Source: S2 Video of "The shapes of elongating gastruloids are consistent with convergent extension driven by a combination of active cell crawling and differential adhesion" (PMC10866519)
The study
The authors grow gastruloids, 3D aggregates of mouse embryonic stem cells used as in vitro models of early development. They measure gastruloid shapes, compare them with computer simulations of interacting cells, and ask which cell behaviours could account for the shapes.

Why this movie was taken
To follow a live gastruloid and individual cells within it. The gastruloid is a mosaic, seeded from E14 cells carrying mCherry-GPI, a fluorescent label anchored in the cell membrane, mixed with unlabelled E14 cells at 1:16. Only labelled cells are meant to be seen; most cells are dark. It had a 24 h pulse of the GSK-3 inhibitor CHIR99021 from 48 to 72 h after seeding, and was filmed from 91 to 96 h. Single panel, greyscale, home-built light-sheet microscope. Each frame is a maximum projection of 40 planes 4 µm apart, one every 10 min for 5 h (31 frames; printed clock in h:min). Scale bar 100 µm. The stacks were denoised for analysis; whether this file shows raw or denoised images is not stated.

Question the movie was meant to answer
How, if at all, do the outline of the gastruloid and the positions of its labelled cells change over these hours?

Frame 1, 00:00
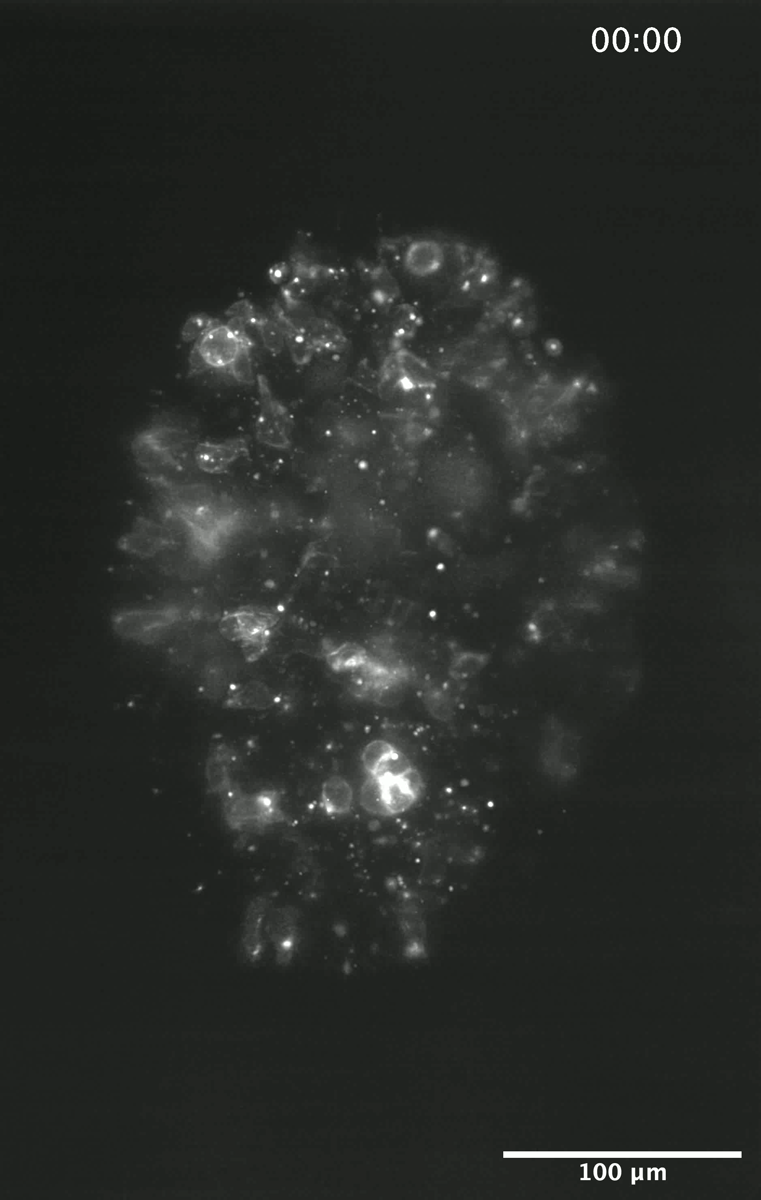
A gastruloid is a ball of mouse embryonic stem cells that, after a pulse of Wnt activation (CHIR99021 blocks GSK-3 and so stabilises β-catenin), breaks its symmetry. In other work, it then lengthens along one axis, with a Brachyury-expressing posterior pole at the extending tip. Elongation could come from cells crawling and intercalating, from differential adhesion, or from local growth. Sparse mCherry-GPI labelling outlines individual cells among dark neighbours, so rearrangement can be followed; the outline of the whole is only implied by the labelled cells.

At about 91 h this aggregate has already lost its spherical symmetry: it is roughly 310 µm long and 220 µm wide, with a broad rounded body narrowing to a blunt end, probably the posterior pole, although no fate marker confirms this. Cells in the body are varied, some rounded, others angular or drawn out, as in loosely packed mesenchyme-like tissue. At the narrow tip, slender cells about 25 µm long stand side by side, perpendicular to the surface and brightest near their outer ends, suggesting a columnar, polarised epithelium. Just behind them, a compact cluster shares intensely labelled interfaces, possibly sister cells in tight contact. The scattered puncta are probably endocytic vesicles or fragments of dead cells.

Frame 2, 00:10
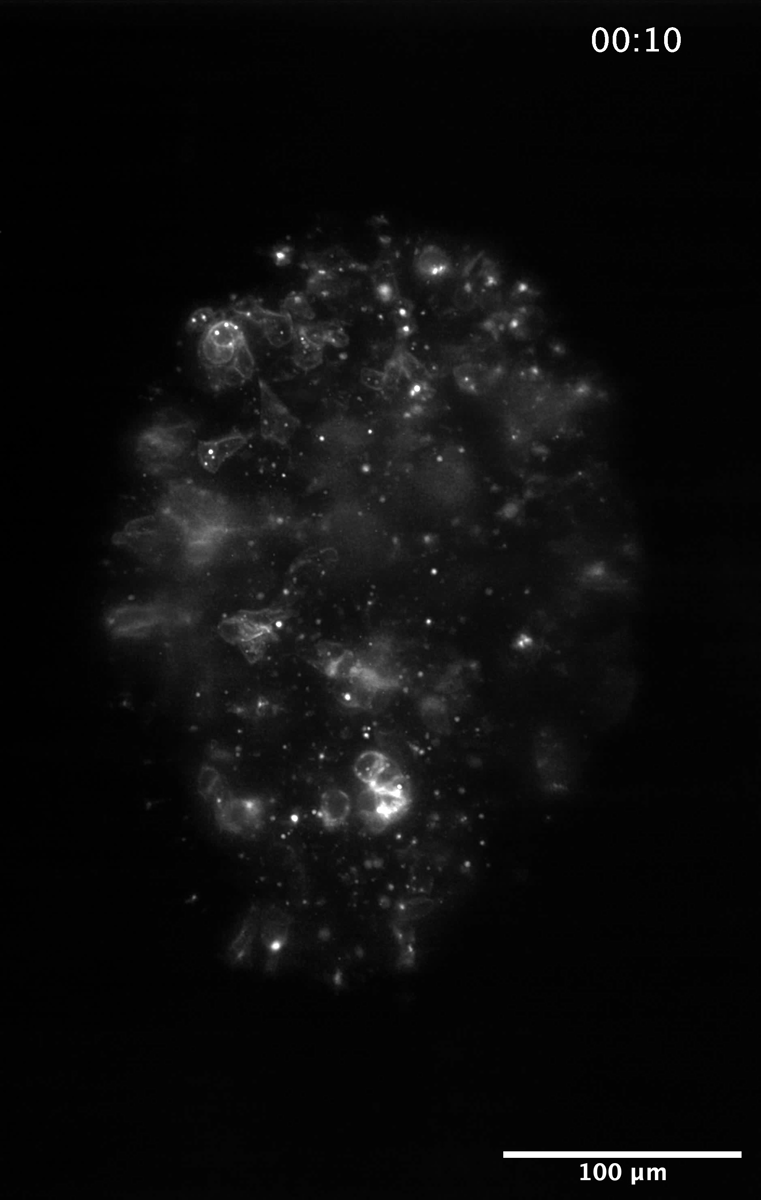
The gastruloid stays a coherent tissue while its cells remodel within it, and in ten minutes they change shape more than position. In the body, a cell that was rounded with a short tail becomes an angular wedge, and the long thin process of another now curves into a hook, while a broad cell close by barely moves. This fits motile, mesenchyme-like cells that extend and retract protrusions through actin turnover, though actin is not labelled.

The compact cluster stays together, but its brightest interfaces shift from a cross toward a zigzag, so its members are probably sliding or rolling against one another without losing contact. The cluster and tip cells move about 4–6 µm together, sideways and tipward, while the opposite end shifts sideways the other way. The sideways part is a rotation of the whole aggregate by about 1°. The tipward part, about 3 µm relative to the opposite end, could be the start of lengthening but is too small to claim yet. The lower background is a display change, not reporter loss.

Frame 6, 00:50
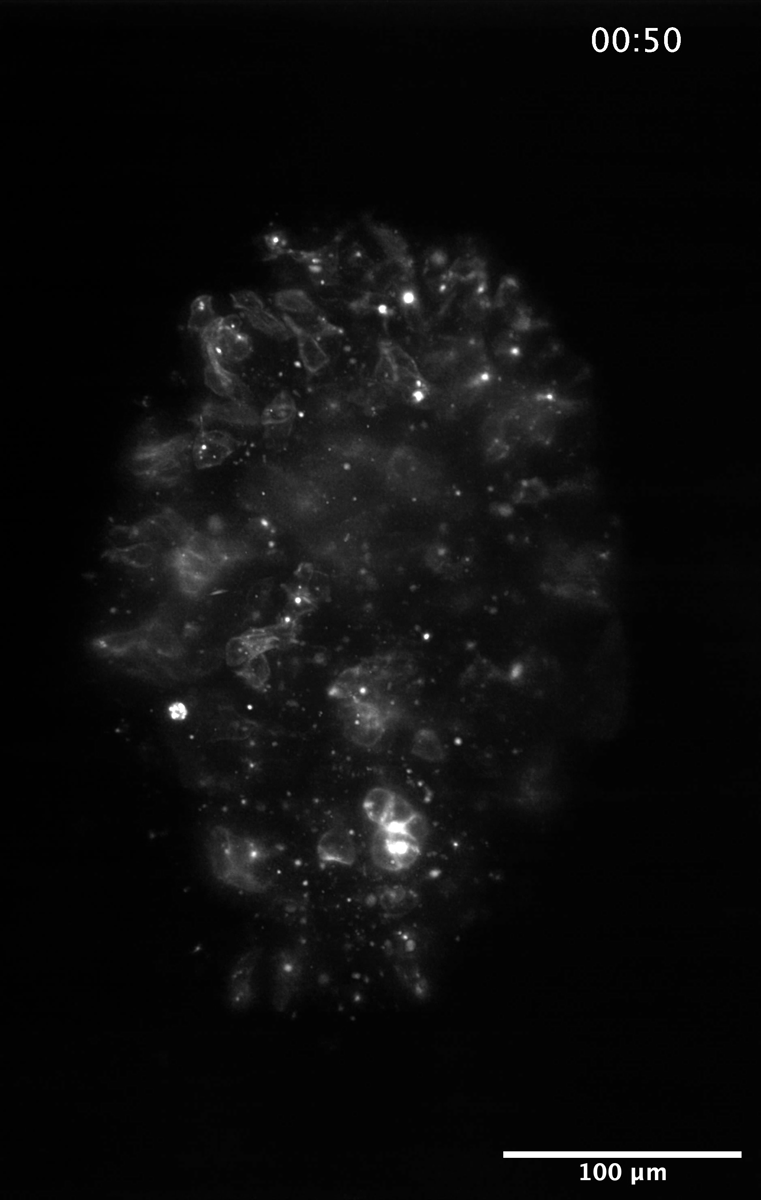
The gastruloid now seems to be lengthening, with most of the stretch in its body. The cluster, its neighbours and the tip cells advance steadily together by about 15 µm in 40 minutes. Cells in mid-body follow by roughly 9 µm, while the opposite end hardly moves. An in-plane tilt alone would not separate cells along the axis like this, though tilting out of plane could still exaggerate the roughly 4% gain in length. Intercalation or crawling in the body could explain it, as could growth, but no neighbour exchange is resolved.

Body cells keep remodelling: one at the flank draws out to a point at the surface, and a slender cell and its folded neighbour become linked in an oblique chain. The cluster stays cohesive, its brightest membrane condensing into two patches at internal contacts, either overlapping membranes or possibly apical-like enrichment. A beaded body, probably an apoptotic cell or its debris, appears beside the flank and moves about 40 µm in ten minutes, too fast for crawling, so it is probably drifting outside the tissue.

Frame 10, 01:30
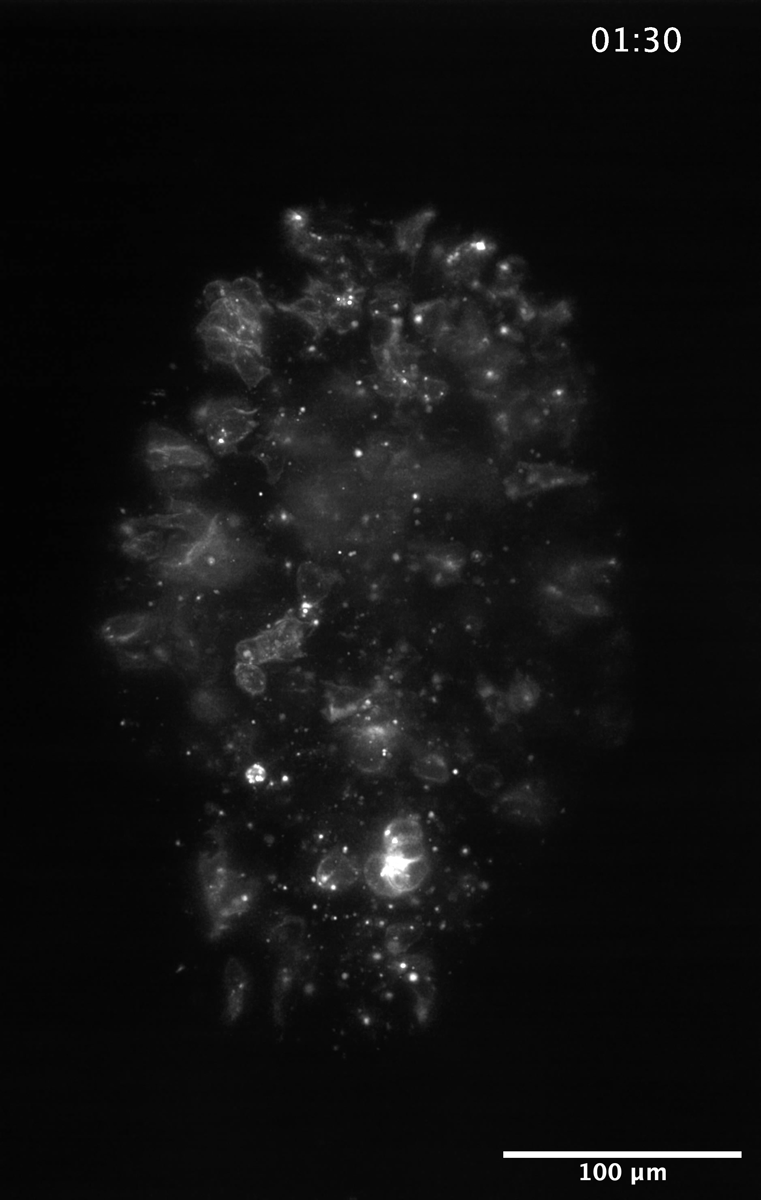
The gastruloid keeps lengthening, now at both ends. The cluster, its single neighbour and the tip cells advance roughly 6–11 µm, the oblique chain behind them barely moves, and the opposite end shifts several µm the other way. The aggregate gains about 3–4% in length with no clear narrowing. If its cells double in about 12 h, as mouse ES cells often do, uniform growth would add only about 1%, so directed rearrangement or cell elongation probably contributes, unless it is tilting out of plane.

Near the tip, a flank cell draws out along the axis into a taper. In the cluster, cells shift from a stack toward a rosette-like packing, and the two intense patches merge into one star-shaped contact. This fits adhesive cells rolling together around a shared junction, though projection could superimpose separate contacts.

The beaded body slows from about 17 to 2 µm per ten minutes, as if drifting debris had lodged against the tissue; its depth is unknown.

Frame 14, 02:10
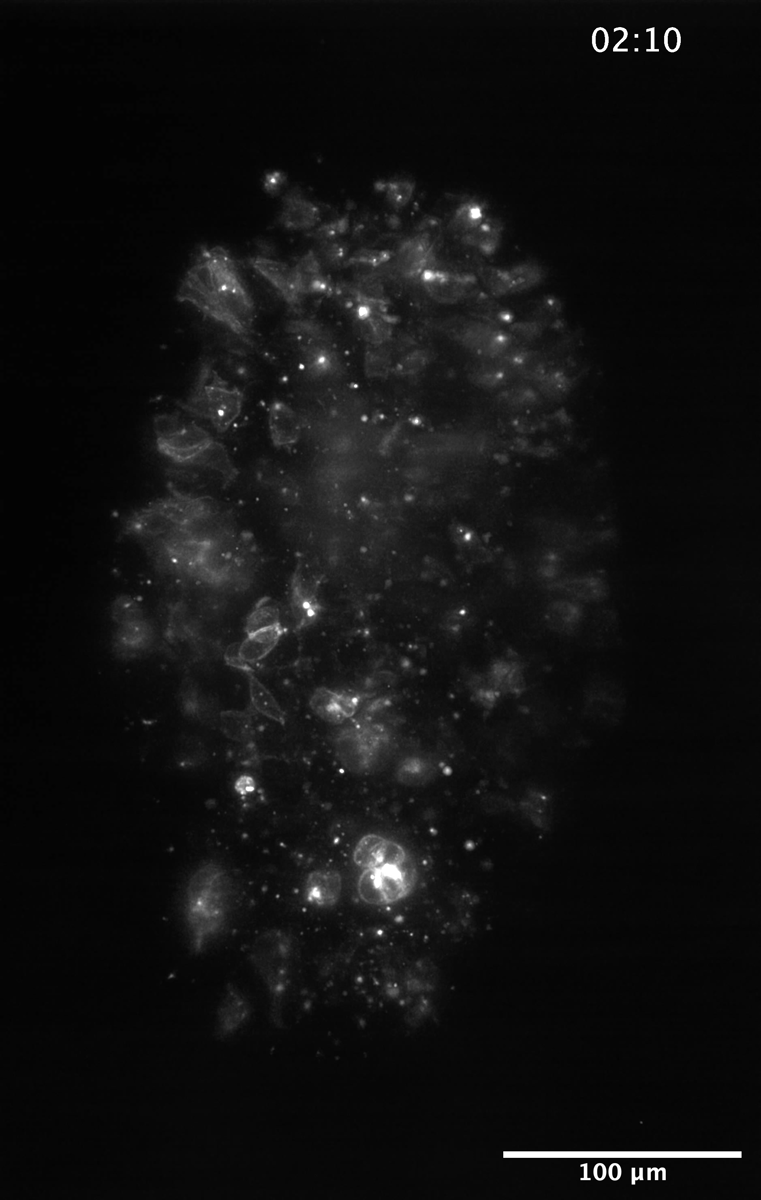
The gastruloid keeps lengthening, but most displacement is now at the rounded end. Cells there move steadily outward by about 14 µm, while the cluster and tip advance about 4–7 µm and slow in the last 20 minutes. The aggregate gains about 5% in length and seems a few percent narrower in mid-body, which would fit convergence by intercalation better than growth. Rotation or out-of-plane tilt could mimic this, and the tip cells' columnar outlines have blurred.

In the body, the rounded cell at the end of the oblique chain draws out into a thin spindle pointing tipward. Above it, two ovoid cells now share a bright flat interface where one broad angular outline stood. They could be new daughters, but no mitotic rounding is resolved, so overlapping neighbours may simply have separated.

The cluster compacts from a stack into a clover of rounded cells around the bright contact, consistent with strong cohesion. The beaded body now travels with the tissue, supporting attachment.

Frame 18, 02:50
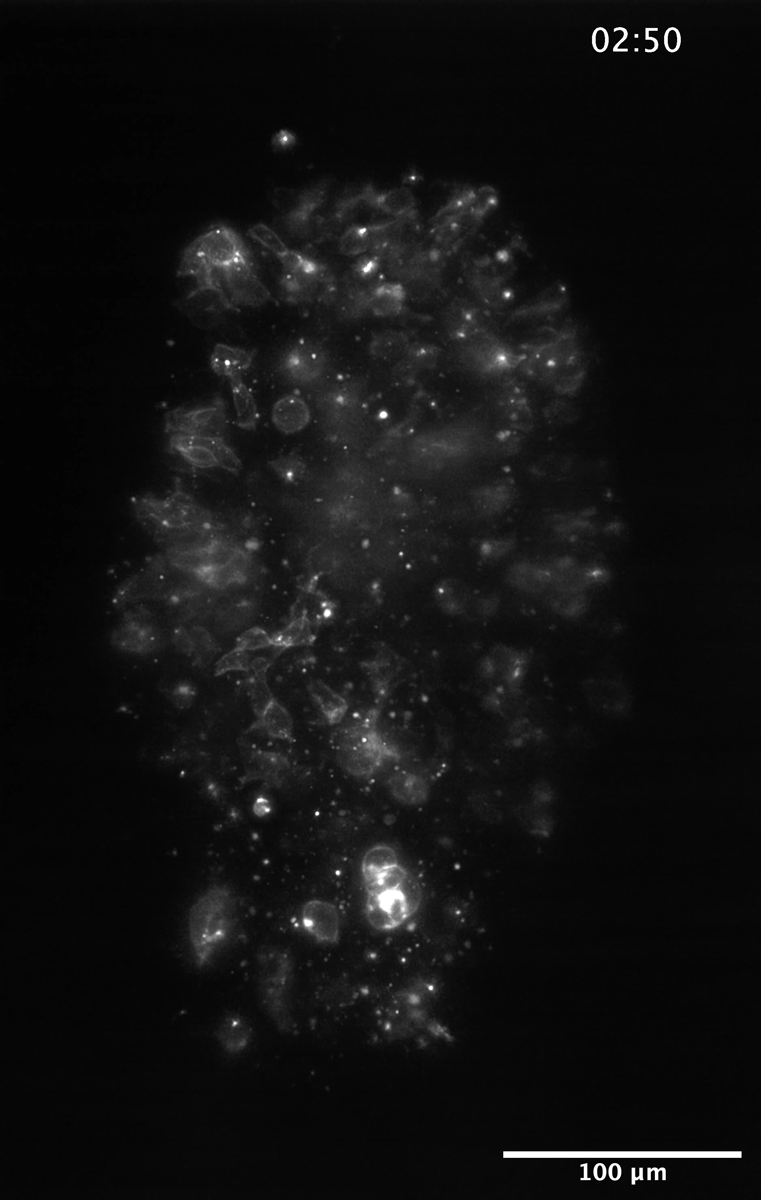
The gastruloid keeps lengthening at both ends. The cluster advances about 8 µm and its single neighbour about 14 µm, mostly in the last 20 minutes, while a fan-shaped cell near the rounded end moves 8–10 µm outward. Mid-body width holds steady, so the few-percent narrowing seen by 02:10 neither grows nor reverses. The neighbour outpacing the cluster suggests cells slipping past it rather than all riding along, although projection hides their depths.

At the rounded end, a bright compact body moves outward by about 18 µm, twice as far as the cells beneath it, and now sits about 20 µm clear of the surface. It is probably a dying cell or fragment being shed, so it should not be counted in the length.

The cluster repacks from a clover into an axial stack, its bright contact shifting tipward, so cohesion does not freeze its arrangement.

In the oblique chain, the ovoid pair spreads into an angular, branched form running across the axis. This could be daughters respreading after division, but separate origins remain possible. In the body nearer the rounded end, an irregular cell becomes a smooth sphere about 15 µm wide and stays round for at least ten minutes, probably entering mitosis. Growth therefore probably continues alongside rearrangement.

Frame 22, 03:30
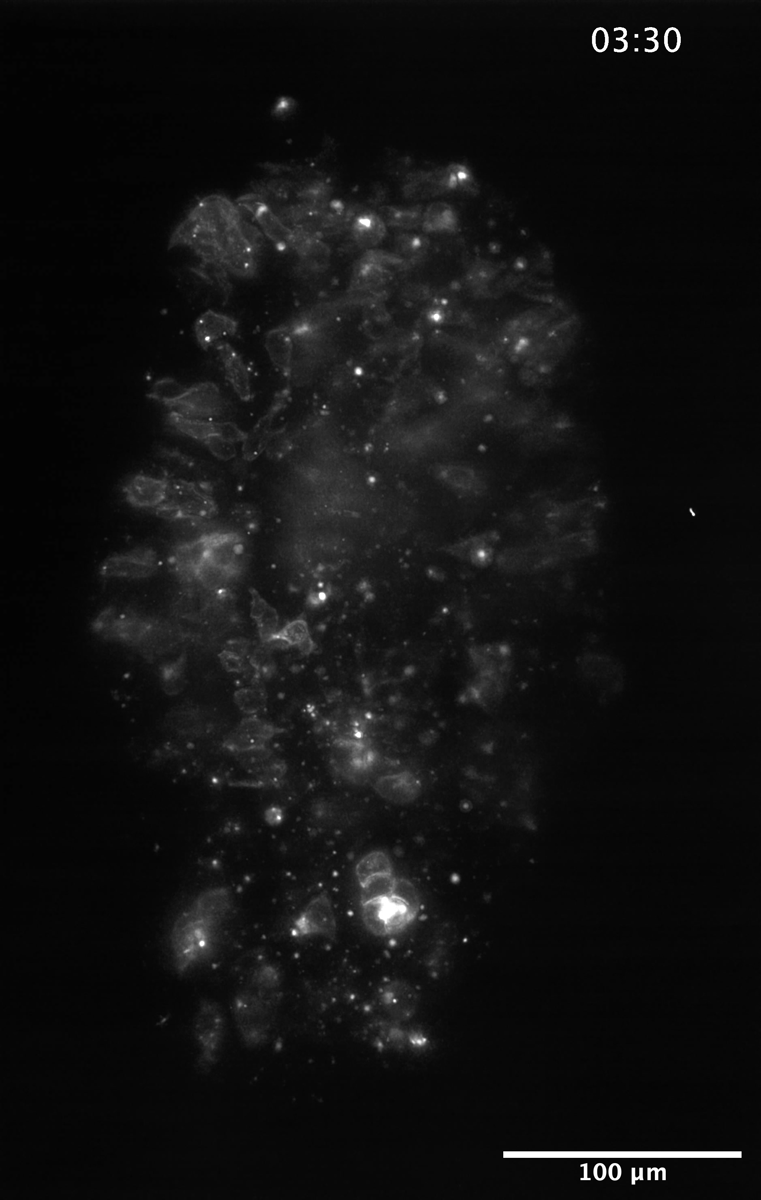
The gastruloid keeps lengthening while cells divide within it. The rounded cell in the body was indeed mitotic: ten minutes later it has become two smaller cells about 13–15 µm apart, which then draw out into spindles. By 03:30 the daughters lie nearly end to end with centres about 35 µm apart but still joined by a thin strand, probably a lingering cytokinetic bridge or a retraction fibre, so they spread and crawl apart before parting fully. Their separation runs roughly along the long axis, but one division cannot show that oriented division drives elongation. Nearby, another labelled outline draws into a dumbbell and separates into two bodies; no rounding came first, so two overlapping cells are as likely as a division.

The lengthening is concentrated toward the rounded end. Its fan-shaped cell moves outward by about 12 µm and flank cells further in by 6–9 µm, while mid-body cells barely shift and the cluster advances only 3–5 µm. This gradient suggests distributed stretching. Length rises about 3–4% without clear narrowing, so growth, changing depth or tilt remain possible contributors.

The cluster's neighbour stops advancing and sharpens into a triangle, so its earlier slip past the cluster was brief. The branched chain breaks into compact pieces, consistent with retracting protrusions and changing contacts.

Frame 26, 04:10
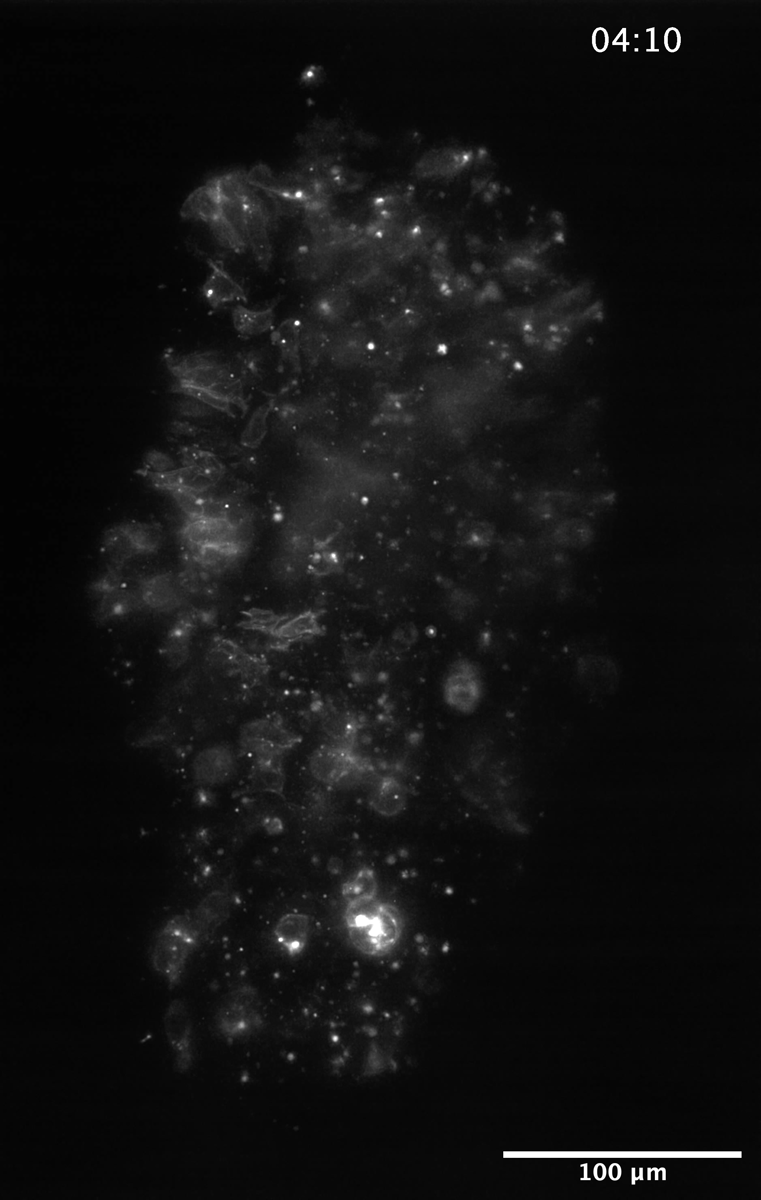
The gastruloid keeps lengthening while the whole aggregate swings slightly. The rounded end and the tip shift sideways in opposite directions by about 6–12 µm, which is rigid rotation, but the fan-shaped cell also moves about 9–11 µm outward and the cluster about 8 µm tipward, widening their separation by roughly 6–7%. In-plane rotation cannot produce that gain, though out-of-plane tilt still could. The body does not narrow visibly, so tissue-wide convergence remains unproven.

The two daughter cells stay linked by a long, thin membrane strand until at least 04:00, an hour after they first appeared as two, so division here is followed by slow separation within the stretching body.

In mid-body, the folded, compact remains of the branched chain spread into a ragged, spiky form about 33 µm long, lying across the axis. Such mediolateral protrusions drive intercalation in other elongating embryos, but no neighbour exchange is resolved here.

A flank cell stays irregular until 04:00, then becomes a smooth ovoid within ten minutes, probably rounding for mitosis. The cluster repacks from a stack toward a compact ball with one small cell attached, its intense contact splitting into patches; its triangular neighbour rounds up too. Adhesion thus seems to keep the cluster cohesive yet fluid.

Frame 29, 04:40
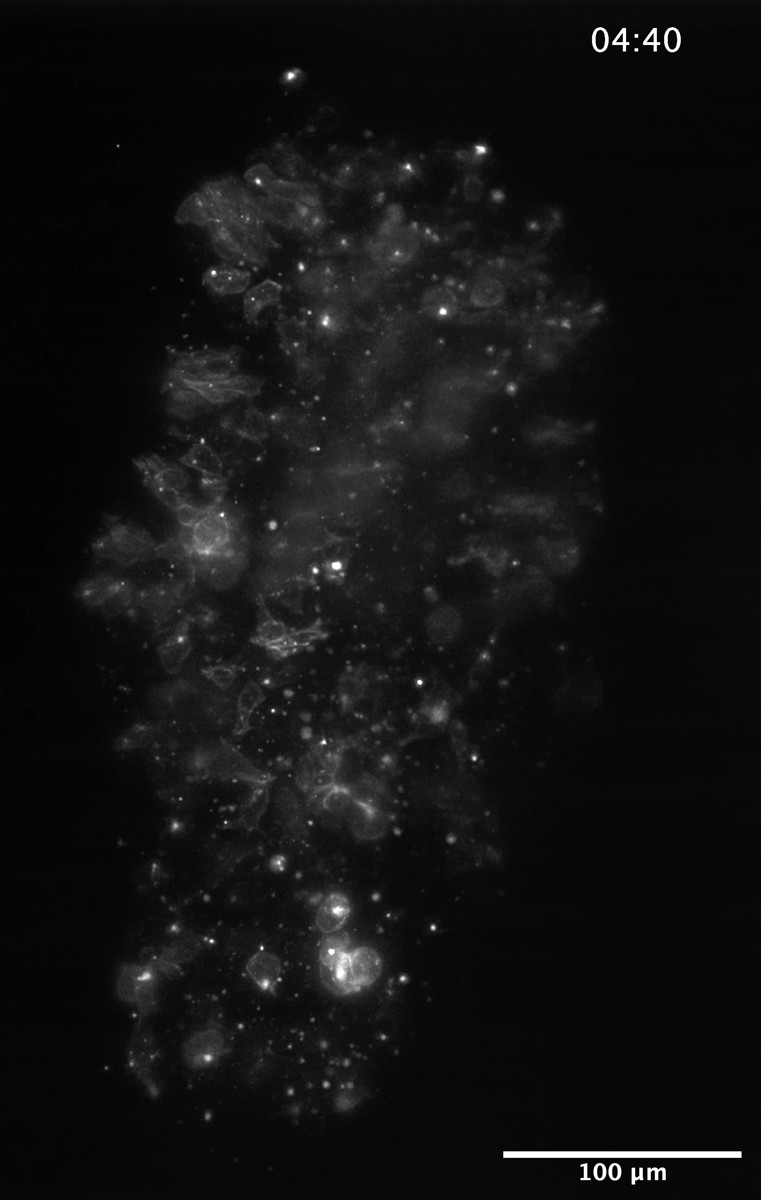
The gastruloid now lengthens mainly on its tip side. The cluster, its single neighbour and the tip cells advance about 12–16 µm in 30 minutes, speeding up slightly, while the spiky mid-body cell follows by only 4–7 µm and the rounded end barely moves. The tip half also swings about 10 µm sideways without an opposite swing at the rounded end, suggesting a bending axis.

At more than 400 µm, the aggregate is about 30% longer than at the start and a few percent, perhaps 10%, narrower. If cells double in about 12 h, growth channelled along the axis could nearly supply this; convergence in width and depth probably adds to it.

The cluster opens from a ball into an axial chain, its rearmost cell trailing about 24 µm behind the main pair, so contacts loosen along the stretch. Further back, a cell with a short bright contact patch gains a curved bright border beside it, probably a tightening contact with its neighbour.

The rounded flank cell probably divides: within 20 minutes of being smooth and ovoid it is replaced by an irregular, process-bearing cell with a smaller spindle-shaped cell beside it, about 20 µm away. The cleavage itself is not caught, and a cell moving into focus could give the same picture.

